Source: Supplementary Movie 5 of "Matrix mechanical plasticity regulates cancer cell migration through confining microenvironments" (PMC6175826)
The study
The authors embed human breast cancer cells in 3D hydrogels made of interpenetrating networks of alginate and reconstituted basement membrane. The gels have similar stiffness and nanometre-scale pores but differ in mechanical plasticity, meaning how much deformation remains after a force is removed. The study asks whether plasticity and proteases matter for cell migration.

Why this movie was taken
It is one of a set of cell-tracking movies comparing low- and high-plasticity gels, with or without protease inhibitor. This one is the low-plasticity gel with 10 µM GM6001, a broad-spectrum protease inhibitor. Cells are MDA-MB-231 expressing RFP-LifeAct (red, labels F-actin), in medium with serum and 50 ng/mL EGF. Single panel: a 3D view of a confocal stack spanning 40 µm in depth, in a box with a grid. White marks appear to be the tracked cell centroids; the files do not give a key for them. Stacks were taken every 10 min; the printed clock runs from 0 to 14 h 30 min. Scale bar 50 µm.

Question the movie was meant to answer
Do cells in this gel change position over the recording with protease inhibitor present, and if so, how many and how far?

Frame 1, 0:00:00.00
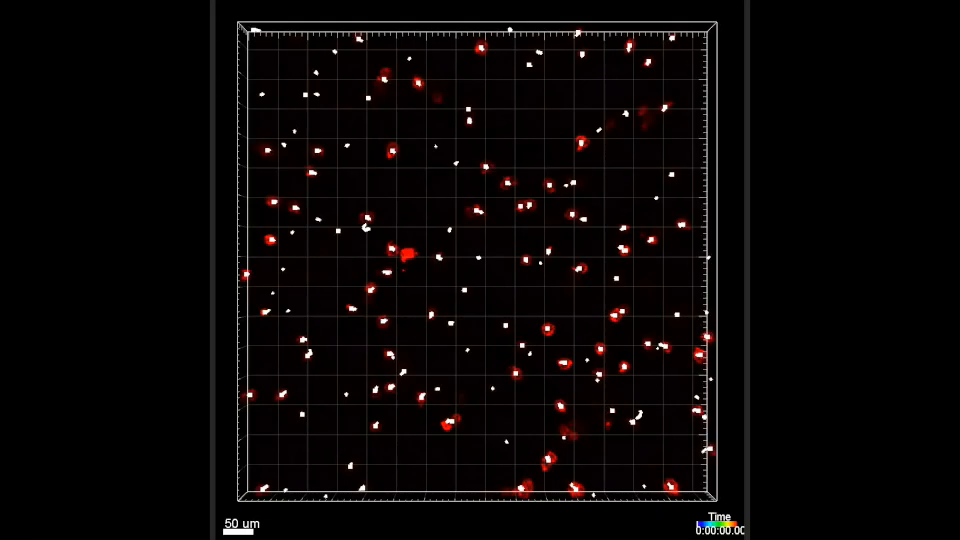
MDA-MB-231 breast cancer cells sit singly, or occasionally in close pairs, inside a matrix whose nanometre-scale pores are far smaller than a cell. The basement membrane component offers adhesion ligands, and serum and EGF supply a motility stimulus. To move, a cell has to make its own opening. In other matrices, invasive cells do this by cutting polymer with metalloproteinases or by pushing and pulling with actin protrusions and myosin contraction. Here GM6001 should block most metalloproteinase activity, and mammalian cells have no enzyme that cuts alginate, so force is the main route left. In a low-plasticity gel, though, a deformed matrix largely springs back when the force is released, so an opening should not persist. The movie tests whether cells can still translocate.

At time zero most cells appear confined and rounded: LifeAct marks F-actin as compact rings about 20 µm across, consistent with a cortical shell around a dark interior. A few cells are elongated or lobed, and one at the lower edge has a faint sideways extension. The marks are of two kinds. The larger squares follow current centroids; the thin traces are most likely each cell's whole track, drawn throughout, because in the companion high-plasticity movie they stay after the cells are no longer drawn. About 80 of roughly 130 traces carry a square now. Bare traces mark places where no cell is currently detected, so they say little about cells at this moment.

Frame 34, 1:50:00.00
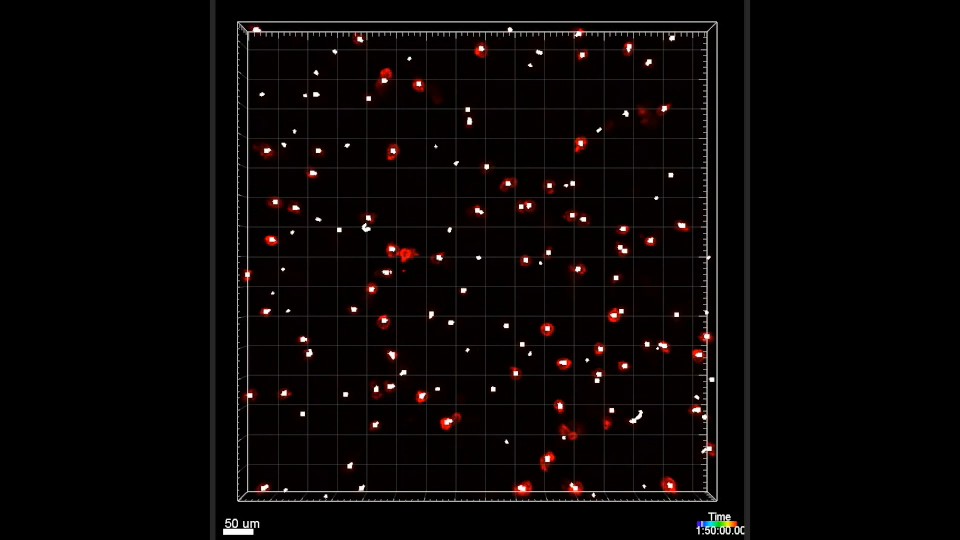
The cells keep their actin cortices active but stay where they are. After 1 h 50 min nearly every LifeAct ring lies within a few micrometres of its starting point, well under a cell diameter. Some of this small shift is toward the field centre from several sides, so it probably reflects gel settling or a depth change in the perspective view more than crawling.

A few cells do change shape. A cell at the lower edge loses its faint sideways extension within the first hour and becomes compact, with no clear advance. The brightest cell changes from a solid mass to a lobed outline, mostly after 1 h 30 min, suggesting actin remodelling, though rotation or a focus change could look similar. Such brief, local activity fits cells pushing on a matrix that recoils, but matrix deformation is not visible here.

LifeAct now surrounds several previously bare marks, supporting the idea that some were dim or out-of-plane cells.

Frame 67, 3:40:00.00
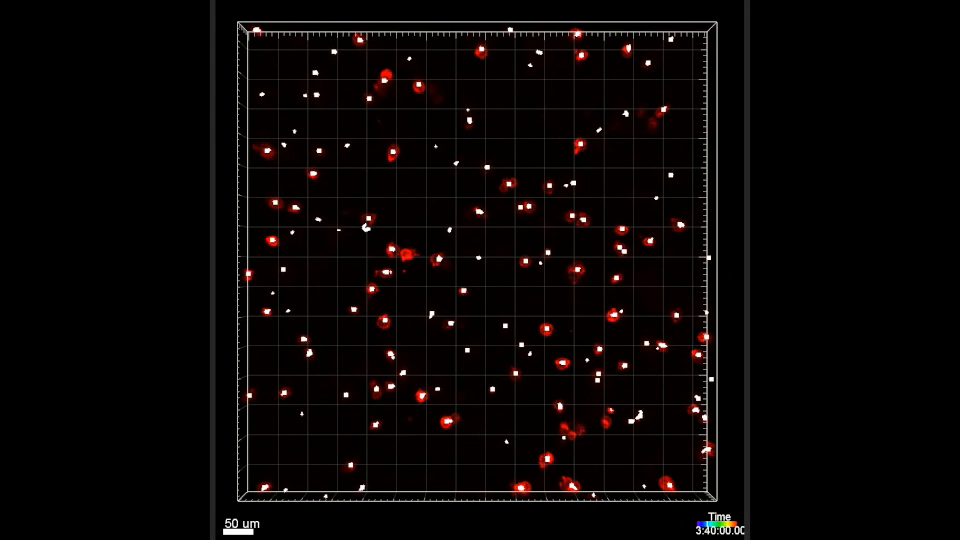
The cells go on remodelling their actin cortices without travelling. Nearly all centroids end within about 1–4 µm of where they were at 1 h 50 min, and part of that small shift again runs inward from all sides. LifeAct also appears around a few more bare marks, as expected if the gel is still settling and bringing cells into the imaged depth.

Shape changes go both ways. A cell just above the lower edge draws in part of its tail by about 2 h 40 min, shortening from nearly 40 to about 30 µm, but a stub remains and its body barely moves. From about 3 h a cell at the edge spreads into a lopsided shape. Another edge cell, the one that lost its sideways extension in the first hour, pushes one out again between about 2 h 20 min and 3 h 20 min and is compact by 3 h 40 min. A cell right of centre gains a faint lobe on one side that brightens through the interval. None of these bodies follows. These cells can probably still assemble protrusions with proteases inhibited, but cannot open a lasting path wide enough for the cell body and nucleus. The matrix is unlabelled, so its recoil remains an inference.

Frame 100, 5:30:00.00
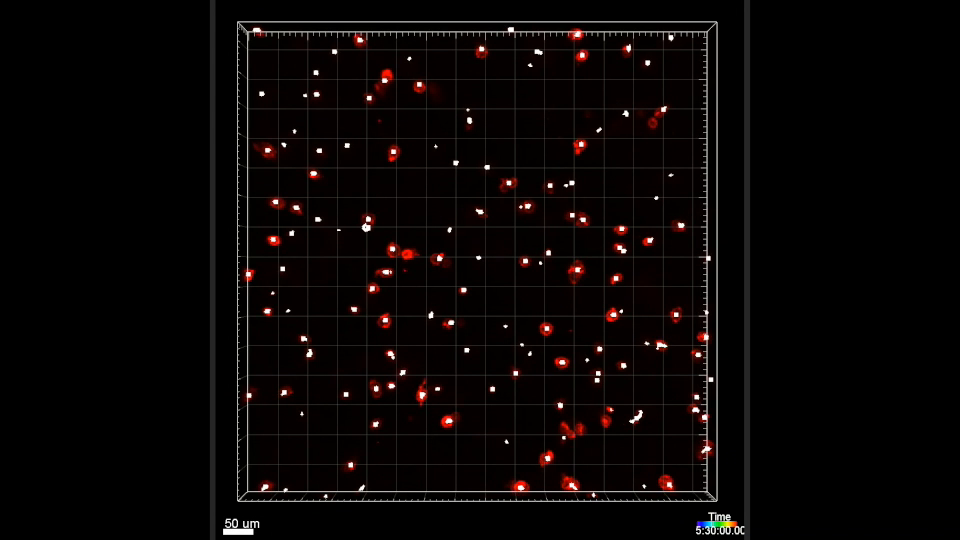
A few confined cells now push out actin-rich protrusions, but their bodies still do not follow. The clearest is a cell in the lower left-centre: round at 3:40, it begins to taper on one side by about 4:30, and by 5:30 it carries a thin, uneven LifeAct process roughly 15–20 µm long, with a short spike on the opposite side from about 5:20, while its centroid moves no more than a micrometre or two. The lower-edge cell, which has already lost a sideways extension twice, puts out another around 4:50 and is compact again by 5:10, so it seems to be probing repeatedly rather than advancing.

Protease inhibition therefore does not stop these cells from protruding. A thin process needs only a small opening, whereas the nucleus needs a far wider one; in other matrices nuclear stiffness limits passage through small pores, and MT1-MMP helps by widening them (PMC6015082). The gel is probably limiting at that step. Retraction could reflect elastic recoil, failed adhesion or the cell's own contractility; this movie cannot separate them.

The other cells hold their positions to within a few micrometres. The lobed cell right of centre fills out to nearly 40 µm long without advancing, by spreading, or as more of it, or of a neighbour, becomes visible.

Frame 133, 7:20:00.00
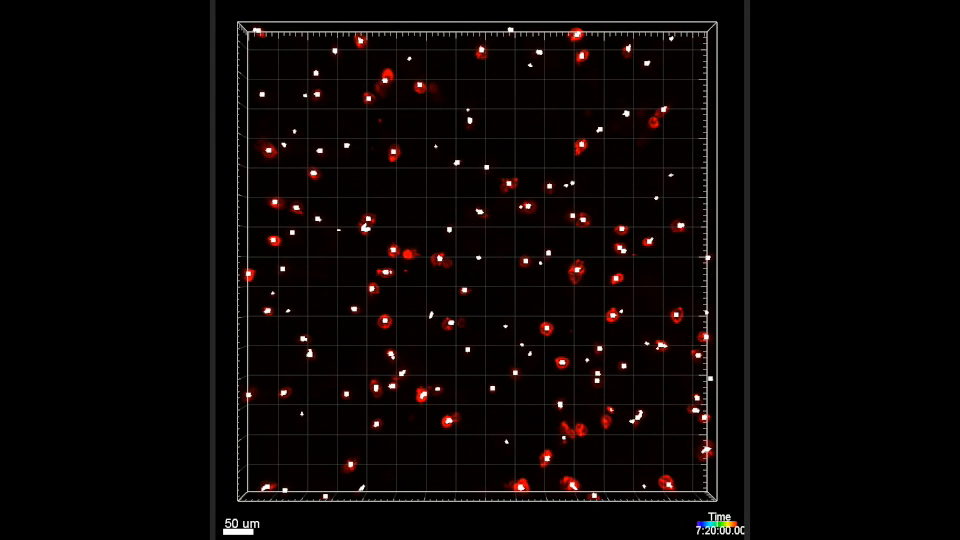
The cell with the clearest protrusion takes it back without having moved. Its actin-rich process in the lower left-centre is still out at about 6:00, shortens by 6:20 and is essentially gone by 6:40, and the short spike on its opposite side fades too. At 7:20 the cell is a compact, bright body, its centroid within a few micrometres of where it started. The whole attempt lasted about two hours, so this protrusion did not become a path for the nucleus. Probably the cell's contractility withdrew it once adhesion or space failed, with gel recoil perhaps helping, but the unlabelled matrix leaves this open.

A dim cell toward the lower right, beside the longest trace, emerges as an elongated LifeAct body about 30 µm long with a tail at one end; its centroid has shifted only 1–2 µm so far. The cell at the lower edge again puts out a faint sideways extension with little body displacement, and the lobed cell right of centre keeps its shape in place. Faint rings become clearer beside a few stationary cells. These could be neighbours entering the imaged depth or lobes of the same cells, so they are not good evidence of migration. Nearly all other centroids hold position.

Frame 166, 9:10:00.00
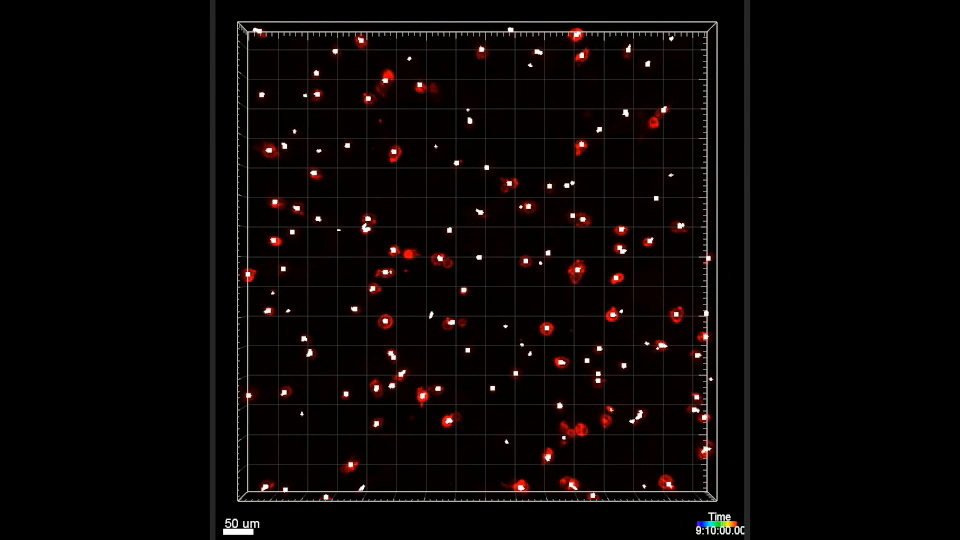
The cells are still locally active and still confined. The bright lower left-centre cell that withdrew its long process puts a short LifeAct-rich spike back out by about 8:10–8:20, on the side where a short spike had stood between 5:20 and 6:20, and still carries it at 9:10, yet its body shifts only a micrometre or two. Reuse of the same side could mean a retained adhesion or a weak spot in the gel. The lower-edge cell shortens its sideways extension at about 7:40–8:10, then lengthens it again without being drawn along. Actin assembly therefore continues hours into protease inhibition, so their immobility is not simply a shutdown of protrusion; room for the body and nucleus remains the likelier limit, although weak traction is not excluded.

The largest candidate displacement is the dim elongated cell on the longest trace, toward the lower right, whose centroid moves unsteadily by about 5 µm away from its tail. A cell just above the lower edge creeps inward by about 3 µm while its outline narrows. Both are fractions of a cell diameter and could be reshaping. Nearly all other centroids stay within 1–3 µm of their 7:20 positions. Faint rings beside several cells sharpen but stay put, favouring stationary neighbours or lobes over arriving migrants.

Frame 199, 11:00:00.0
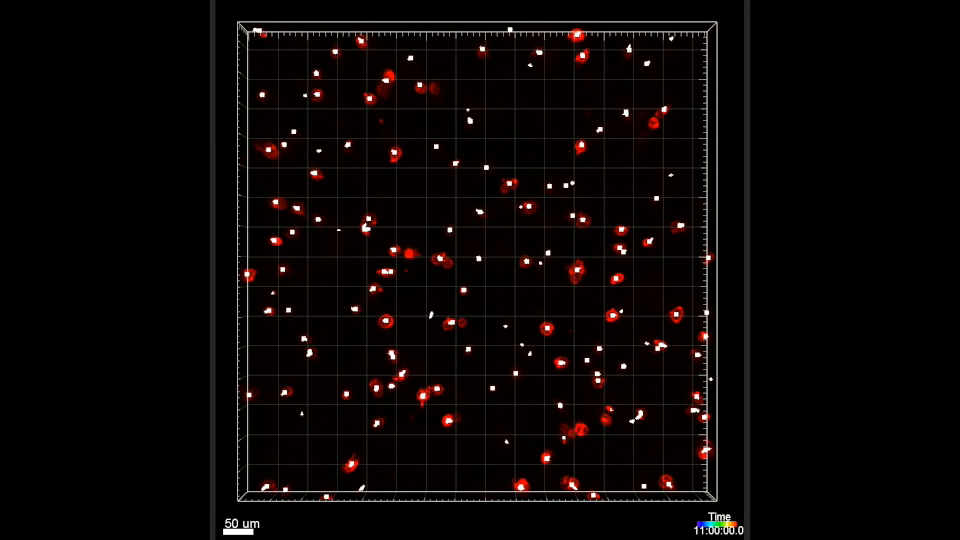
The largest body shift of the recording happens now, and it is still less than a cell diameter. The dim elongated cell on the longest trace, toward the lower right, withdraws its tail between about 9:40 and 10:20; its centroid moves some 7 µm away from the tail between 10:00 and 10:30, and its LifeAct gathers into a ring at the far end of the trace. This could be one true step of migration or an elongated cell rounding up at its front.

Elsewhere protrusions come and go without travel. The lower-edge cell holds its thin sideways extension until about 10:20–10:40 and is compact at 11:00, its body within a couple of micrometres of where it began. The bright lower left-centre cell keeps its short spike, and from about 10:20 a LifeAct bridge joins it to a brightening neighbour, either a contact or an overlap in the projection. A cell near the left edge keeps a lateral process.

The cell just above the lower edge rounds up within about 10–20 minutes, loses much of its visible area and slips back by 2–3 µm, so its earlier creep was probably reversible reshaping. Recoil of an elastic gel would fit, but so would cortical contraction. One faint ring beside a bright cell fades, through retraction or leaving the imaged depth. Nearly all other centroids stay within 1–3 µm.

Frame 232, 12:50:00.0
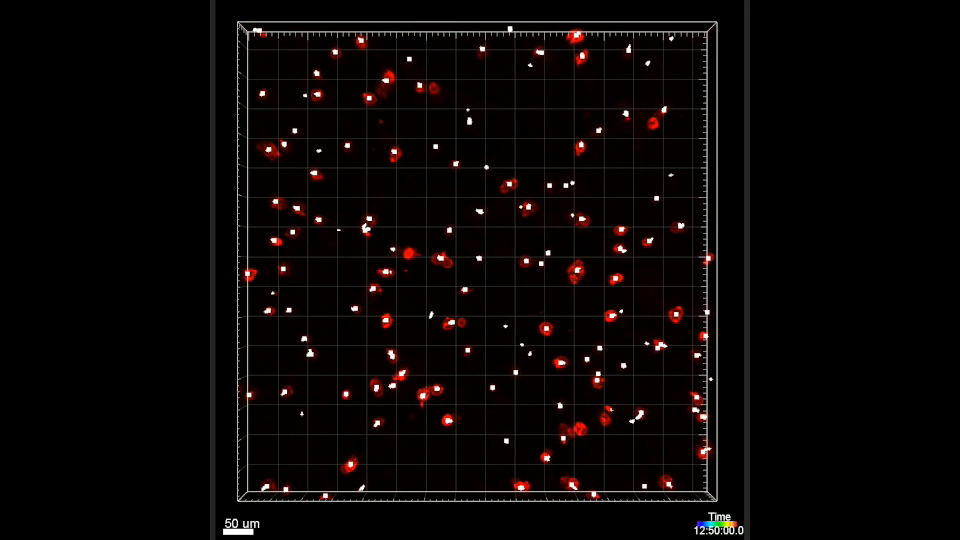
The cells remain caged: they reshape their actin cortices, but no body visibly travels over this interval. The bright lower left-centre cell still carries its spike, now more than four hours after it first appeared, and the cell near the left edge keeps its lateral process, yet neither is drawn forward. Protrusions can therefore be stable without producing movement, which fits a block at the stage of making room for the nucleus, or of generating enough traction.

A round cell left of centre narrows from about 12:10 onward, and one at the lower edge flattens by 12:50, both essentially in place. Cortical contraction or a turn within the pocket could explain either.

One left-centre cell loses its LifeAct ring, fading from about 11:30 until only its nearly stationary mark remains at 12:50. It may have shifted out of the imaged depth, lost reporter signal or died; its disappearance is not evidence of lateral migration. Nearly all other centroids stay within 1–3 µm.

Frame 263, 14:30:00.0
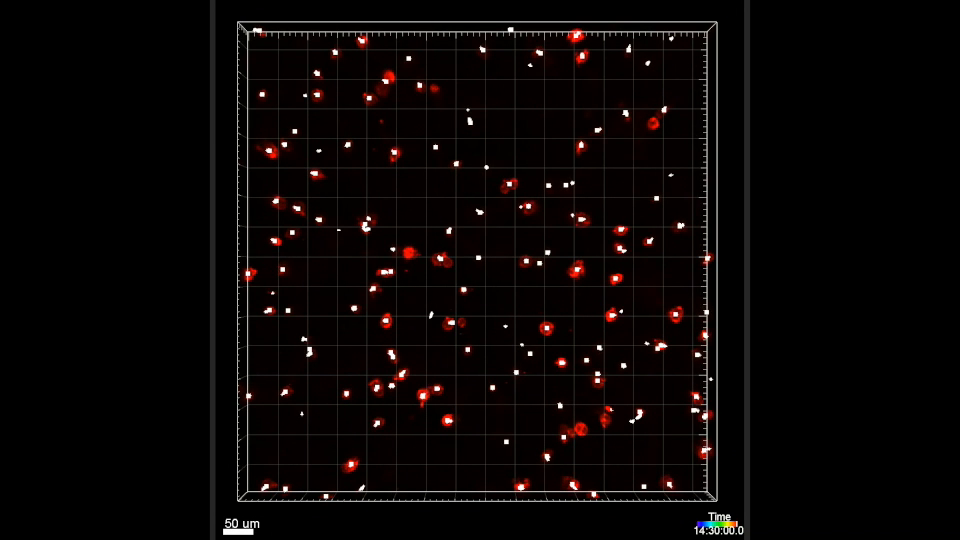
The cells end the recording still confined, reshaping without travelling. The lobed cell right of centre draws in its lower lobe within one 10-minute step at about 13:30–13:40, shortening from about 42 to 33 µm, and stays shorter; its centroid shifts about 3 µm away from the lost lobe, as a change of shape alone would produce. A dim ring among the upper left cells shrinks into a small solid body by 13:40, also in place; contraction, rotation or a depth shift could explain it. The bright lower left-centre cell keeps its spike and its bridge to a neighbour, and the cell near the left edge its lateral process, neither advancing.

Across 14.5 h, no clearly followed LifeAct-labelled body migrates a cell diameter. The longest elongated mark, toward the lower right, joins two adjacent traces, and both showed centroids at the same time earlier on. The dim cell on the longer one moved only about 13 µm between 6:00 and 13:00, part of it as its tail was withdrawn. This fits cells that can still protrude but, in an elastic gel with proteases inhibited, cannot make lasting room for the nucleus. This movie alone cannot separate the inhibitor's effect from that of low plasticity.

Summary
MDA-MB-231 cells sit in gel pores far smaller than themselves. GM6001 should block most metalloproteinases, leaving mainly force to open a path, and a low-plasticity gel should largely spring back from force. From 0:00 to 14:30 the cells behave as if caged: LifeAct-labelled cortices keep reshaping, but bodies stay within a few micrometres, part of that being a shared inward drift that slows over the first hours. Some cells protrude. One bright cell in the lower left-centre extends a process of about 15–20 µm by 5:30 and withdraws it by 6:40 without advancing; the same cell then grows a spike on its opposite side by about 8:10–8:20 that remains at 14:30. A lower-edge cell extends and withdraws sideways several times and is compact at 11:00. A lobed cell right of centre draws in a lobe at 13:30–13:40.

So protrusion survives the inhibitor, but translocation does not follow. The likely limit is lasting room for the nucleus, with weak traction an alternative. Neither recoil nor the nucleus was imaged.

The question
Essentially no: no LifeAct-labelled cell clearly migrates one cell diameter (about 20 µm). The thin marks are most likely whole-recording tracks: all but one of about 133 span less than 15 µm, drift and line thickness included. The exception, toward the lower right, spans about 27 µm but is two adjacent traces, whose centroids are shown together between about 2:00 and 5:10. On the longer of these a dim, elongated cell shifts about 13 µm between 6:00 and 13:00, most abruptly at 10:00–10:30 as its tail withdraws. It is the one candidate for a migratory step.

The low-plasticity companion without inhibitor also has no trace over 15 µm (of about 156), whereas in the high-plasticity companion with GM6001 about 33 of 143 exceed 15 µm and the longest reach about 55 µm. That points to plasticity rather than the inhibitor as the main limit, from one movie each. Movement in depth, cells that carry no centroid and an exact count remain open. Comparing 0:00, 7:20 and 14:30 shows the confinement best.

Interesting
First, within one cell, a long process is withdrawn in about two hours while a later spike on the opposite side lasts over six, at a side where a short spike had stood between 5:20 and 6:20. The spike may be anchored to the matrix yet unable to pull the nucleus through. The difference in lifetime is fairly certain, the cause is not. From about 10:20 a LifeAct bridge also joins this cell to a neighbour, by contact or by overlap. Nuclear labels, embedded beads and myosin inhibition would test it.

Second, current centroids rise from about 78 to 102 as LifeAct appears at bare traces throughout the recording, while other cells fade: a left-centre cell by 12:50, and an upper-centre one faint at 11:00 and nearly gone by 14:30. Gel settling could explain both; depth movement, reporter change or death could explain some. Fiducial beads, deeper stacks and a viability dye would separate them.

Third, small rings beside stationary cells, such as one near the centre from 7:20 to 14:30, persist without moving. They could be neighbours, lobes or stable blebs; I am unsure. Membrane and nuclear labels at higher resolution would show whether they connect to the cell or contain a nucleus.

